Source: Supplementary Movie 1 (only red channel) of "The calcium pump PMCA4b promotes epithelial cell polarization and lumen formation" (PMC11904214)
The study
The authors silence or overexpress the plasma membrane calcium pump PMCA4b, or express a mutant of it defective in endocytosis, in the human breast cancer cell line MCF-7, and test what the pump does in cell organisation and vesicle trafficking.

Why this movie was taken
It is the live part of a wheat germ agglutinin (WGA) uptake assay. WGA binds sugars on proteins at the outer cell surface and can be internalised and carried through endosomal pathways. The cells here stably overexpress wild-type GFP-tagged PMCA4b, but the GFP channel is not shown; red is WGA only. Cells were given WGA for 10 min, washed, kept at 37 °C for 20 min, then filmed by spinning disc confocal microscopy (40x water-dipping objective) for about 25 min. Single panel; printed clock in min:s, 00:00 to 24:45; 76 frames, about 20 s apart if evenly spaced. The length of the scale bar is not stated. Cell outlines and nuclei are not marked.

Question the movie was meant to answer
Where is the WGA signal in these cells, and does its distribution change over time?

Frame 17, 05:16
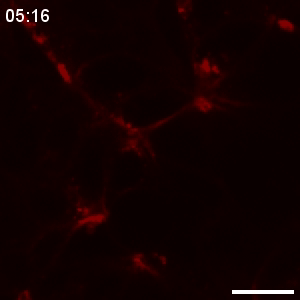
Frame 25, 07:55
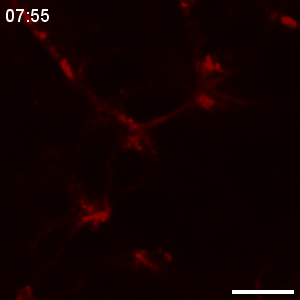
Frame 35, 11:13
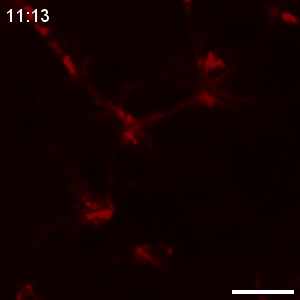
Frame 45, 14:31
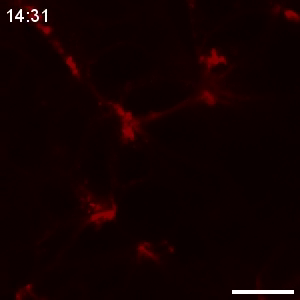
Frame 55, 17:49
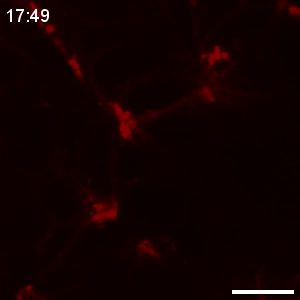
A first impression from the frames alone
Loose puncta and finger-like strands condense into one dense WGA body at a multicellular junction. Seen: early on, the junction is a row of puncta above a loose, splayed cluster. From about frame 28 the cluster tightens, and by frames 45-58 row and cluster form one continuous lobed body while outlying spots fade. The notes record a signal rise of more than half. Known: in other epithelial cells, recycling endosomes can deliver cargo to a shared membrane site before a lumen opens. Inference: this could be endosomes converging on a nascent apical-like site between MCF-7 cells. Contact folding, or tilt bringing a vertical contact into the plane, could also produce it.

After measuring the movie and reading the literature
Scattered lectin-labelled spots merge where cells meet
At one meeting point of several breast cancer cells, scattered spots of a surface-binding dye draw together into one brighter lump in about ten minutes while the cell borders beside it close up; what drives this is untested, and clusters in two control fields also brighten and join up to some degree.

The limits come first. This is one vertex, 1 of 5 tracked foci, in the only wild-type field. The tests that would name a mechanism (depth stacks, quenching of surface WGA, endosome or junction markers) cannot be run on these files.

The first reader's observation holds. A row of WGA puncta above a splayed cluster with strands becomes one lobed body between about frames 23 and 53. Signal in a tracked disc stays nearly flat, then reaches about 1.7 times its start. Bright parts fall from about four to one, and this holds over four thresholds, though the date of joining moves from about frame 28 to after 43. The display clips, so the gain is a minimum and solidity is overstated. The other four foci do not do this: two brighten by 21-31%, and two dim and split.

In the companion GFP file a membrane arm moves to the node over the same period, beginning at frame 21 against 25 for WGA; their rates correlate at 0.71 without lag. This is coincidence in one event, not cause. Nearby losses in the plane cover only a quarter to under half of the gain, so signal also enters the section from another depth. I infer that contact rearrangement gathered and tilted WGA-rich material into view. The main lobe lies on the GFP-dim side, so its own border is hard to see.

Several measurements count against me. GFP line widths elsewhere change in different directions, so steady focus is not shown, and focus change remains a serious rival. Vesicles arriving from other depths would also raise the signal, so endosome delivery to a nascent apical site is not excluded. No lumen or marker supports it.

In the control fields, 2 of 3 usable clusters brightened and joined, one of them later falling back; the third dimmed to 0.46. An edge in the LA field turns from spots to a line by eye. These clusters are not proven equivalents, so they only argue against assigning the event to PMCA4b from this movie.

The paper cites the movie for WGA vesicles gathered to one side, and shows WGA spots around pre-lumens in fixed cells; its model figure shows vesicles near an emerging lumen. I found no account of this time course there. Coalescing apical compartments and convergence of endosomes are established in MDCK cells. My limited searches found no live WGA record in MCF-7 cells. This is a real, single, modest example of a known kind of event.

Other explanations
1. Endosomes converging on a nascent apical or pre-lumen site (about 25%). For: WGA given 30 min earlier, some spots look vesicular, vertex position, and the paper's fixed images put WGA spots around pre-lumens. Net gain in the plane would also fit delivery from other depths. Against: no marker or open lumen; low PMCA4b overlap in the main lobe; 2 of 3 tracked control clusters also brighten and join. Not excluded.
2. Focus drift or tilt alone (about 20%, raised after). For: two foci fade and two brighten beside the node; GFP line widths shift in different directions: one left wall 5 to 9 then 6 px, central-cell arm 14 to 17 px with its peak 159 to 92, lower-right arm 11-19 to 8-9 px. Against: strands move continuously; the rounded cell nearby keeps right edge x 163-168 and, where detected, top arc y 198-200, though a cell's midline is a weak focus gauge.
3. Lectin cross-linking or capping of surface glycoproteins by multivalent WGA (about 4% alone). Untested.
4. Display clipping or compression (about 1%): exaggerates solidity, cannot create the movement.

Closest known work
Nearest opened: PMC11904214 (source): same cells and label; reports polarised WGA vesicles and WGA spots around pre-lumens; differs in having no time course of condensation. What is left as new is only the time course at one vertex and its coincidence with a closing GFP contact.
PMC13547361 (opened, passages): MDCK apical cargo in vacuolar apical compartments that appear to fuse or coalesce and later fuse at the apical initiation site; same general picture; differs in cell type, marked apical proteins and electron microscopy.
PMC4976216 (opened, passages): Rab11/FIP5 endosomes targeted to midbody and apical initiation site in MDCK; same idea of convergence; differs in being tied to division and identified by markers.
PMC11550478 (abstract from search only): lumen formation from junctional patches through actomyosin regulation in zebrafish; resembles the contact reading; no WGA.

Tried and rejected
Circle fitting of the rounded cell as focus gauge locked on to neighbouring membranes (radius 32 to 22 px); edge positions used instead, but the left edge is missing late and the top arc is missing at frame 33. GFP line widths as a focus gauge gave mixed results, affected by real shape change and compression, and do not support steady focus. Whole-field mean (15.7 to 16.3) cannot separate focus from redistribution. LA oval-cell tracker moved to another structure early, so its intensity series is not used. Timing correlation is broad and cannot give an order of events, although the arm starts slightly earlier (frame 21 against 25).

